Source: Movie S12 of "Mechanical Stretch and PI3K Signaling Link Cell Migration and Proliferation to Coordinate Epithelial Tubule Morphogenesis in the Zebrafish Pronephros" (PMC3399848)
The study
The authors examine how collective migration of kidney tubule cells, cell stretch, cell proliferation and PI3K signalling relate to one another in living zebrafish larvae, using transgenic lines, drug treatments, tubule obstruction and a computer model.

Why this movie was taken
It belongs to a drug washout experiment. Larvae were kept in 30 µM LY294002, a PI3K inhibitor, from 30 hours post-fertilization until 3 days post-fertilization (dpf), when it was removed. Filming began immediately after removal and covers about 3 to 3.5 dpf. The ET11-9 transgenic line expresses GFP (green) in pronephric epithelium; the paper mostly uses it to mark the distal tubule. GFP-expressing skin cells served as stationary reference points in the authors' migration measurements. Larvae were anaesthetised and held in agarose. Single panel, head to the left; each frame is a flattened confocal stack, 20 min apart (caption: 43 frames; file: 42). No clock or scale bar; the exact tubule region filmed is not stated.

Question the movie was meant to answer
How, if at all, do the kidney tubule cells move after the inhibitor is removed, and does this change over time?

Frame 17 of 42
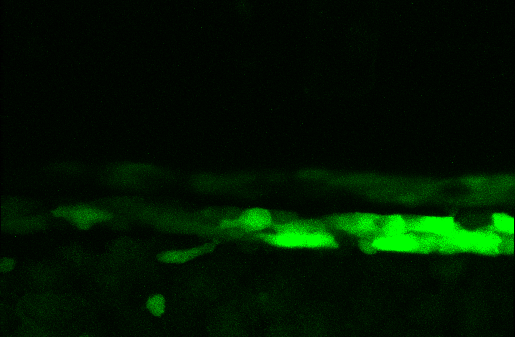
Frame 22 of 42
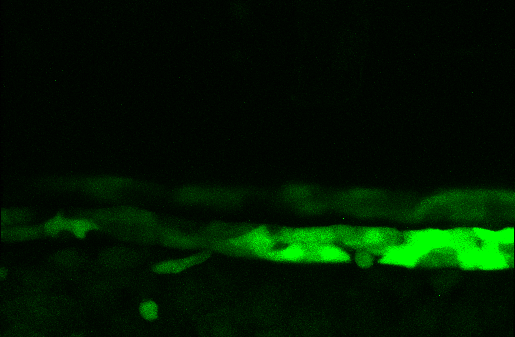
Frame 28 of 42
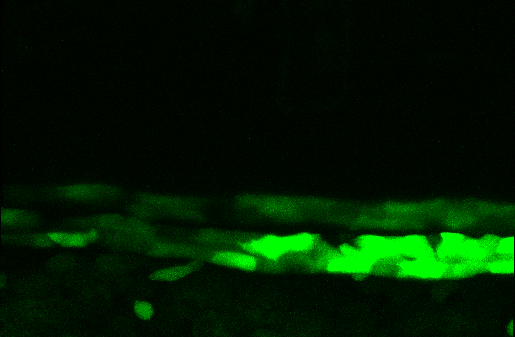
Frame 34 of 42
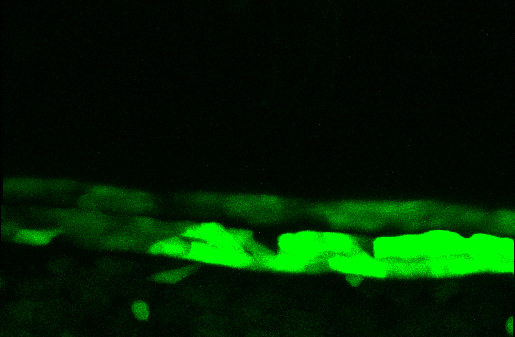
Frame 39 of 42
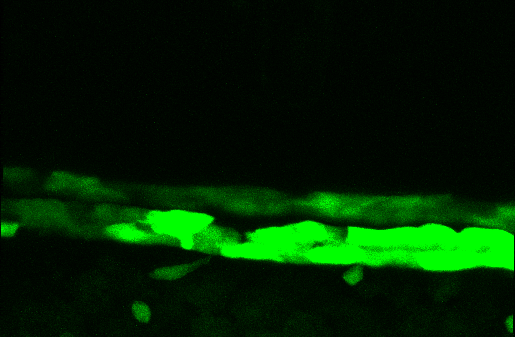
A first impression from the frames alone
Headward movement starts at the rear and reaches the front later. Seen: the bright ventral edge and the low-GFP dome set off headward around frames 24-26 at close to full speed. The small leading cell then creeps at a fraction of that pace and speeds up only around frames 28-33. The irregular cell barely advances until about frame 30. Onset therefore travels toward the head over roughly 2 h, with tissue ahead crowding first. Inference: if front cells simply pulled a passive tube, the front should start first and stretch should precede rear movement. Rear-first onset fits distal cells regaining their own motility, release of a posterior restraint, or pushing from behind. The later front-faster phase would then be a second regime. The notes describe the speeds but not this order of onset.

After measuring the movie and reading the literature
Kidney tube restarts headward movement from the rear
After a growth-signalling blocker was washed out, one of the two kidney tubes seen in a single zebrafish larva resumed its movement toward the head at its tail end first, and the head end sped up one to two hours later; the cause was not tested.

What speaks against a general claim comes first: ordered onset appears in one of two tubules, in one larva, and no other movie opened contains a comparable restart. S13 is already moving at its first frame, S11 recovers weakly and only at its front, S10's near tubule never restarts, and S5, with the drug still on, hardly moves.

Within the nearer tubule the order is solid. After removal of the PI3K inhibitor it slides tailward, then headward. Rear tracks reach a quarter of their peak headward speed at frame 24.5, front tracks at 27.6, and peaks come at 29 and 35. The rear is earlier in 88 of 88 front-rear track pairs, and in 40 of 40 using only tracks that stay apart; the order survives without drift subtraction, and a second method agrees. At frame 27 the rear moves 11.5 px per frame and the front 1.7, and a ventral front-rear pair closes from 315 to 252 px by frame 30. Limits: the end of tailward motion has no axial order, rear pixels are saturated, and clipping makes some rear values erratic. The irregular cell starts at frame 27-28, not 30.

The farther tubule shows no onset order, and its earlier rear peak depends on the drift reference. It turns at frame 16 against 23 for the near one (14 against 23 without drift subtraction), so one washout clock for the whole larva does not explain the timing.

The cause is untested. No nuclei are labelled, the distal end is off-screen and nothing was cut. Under the drug the distal tubule is stretched (Fig. 3) and divisions peak at 6.5 h (Fig. S7C), before the rear speeds up at 7.8 h. In the authors' model, lifting the proliferation block speeds up the rear first, whereas restoring flow alone starts all positions together. But the model's front either starts at once or stays reversed, unlike the real front, and dorsal and front parts of the tubule were not lengthened beforehand. I give release of distal stretch 45% and distal cells recovering first and pushing 30%. Front pulling is unlikely, because tissue ahead of the rear shortens.

The paper reports the reversal, unexplained, and a four-cell average peaking at 9 h, not the order. The order partly follows from its own model. Naylor and colleagues showed distal pulling, tailward and earlier. What is left as new is a timing detail in one tubule. Nuclear-labelled washout larvae filmed to the cloaca, with cuts before restart, would decide.

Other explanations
1. Distal cells regain their own motility earlier and push (30%). For: same kinematics, crowding ahead. Nothing here excludes it; regional recovery was never measured.
2. Obstruction or loss of flow that resolves, with flow-driven restart (15%). For: paper links reversal to obstruction; near tubule reverses 7-9 frames after the far one. Against: simulated flow restart is simultaneous.
3. Front cells pulling a passive tube (3%). Against: rear first, tissue ahead shortens.
4. Body drift, rolling, saturation or tracking artefact (7%). For: saturation at the rear, ventral shift. Against: order survives without drift subtraction and with distinct tracks only, and appears in two methods.

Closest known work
PMC3399848 (source, opened): nearest. Same movie, reversal, late burst, distal stretch under the drug, and a model whose code gives a rear-biased burst. Left as new: the order of speed-up along one tubule, and the two tubules turning at different times.
PMC5069491 (Naylor 2016, opened, passages read): before 24 hpf the distal segment pulls proximal segments tailward (laser severing), and an LY294002 section links PI3K to proliferation. Same idea of the distal end setting motion; opposite direction, earlier stage, no washout.
PMC7235313 (abstract only): onset of monolayer migration spreads from the leading edge into the bulk, the opposite order, with a free edge.
PMC5990758 (abstract only): backward-travelling velocity waves in monolayers without proliferation.

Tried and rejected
Turning-point order: none. Far-tubule onset order: none in either reference frame. Repeats in S5, S10, S11, S13: no comparable restart. A check measured a folder 'other4' that I had not opened, apparently S4 by its name; it shows steady headward motion and is not used. Movie S9 was opened but not measured; the model code was rerun instead. A faint dorsal background box moves about 80 px over the movie against about 34 px for the skin cell, so absolute speeds before frame 22 depend on the reference. Literature searches found nothing closer.

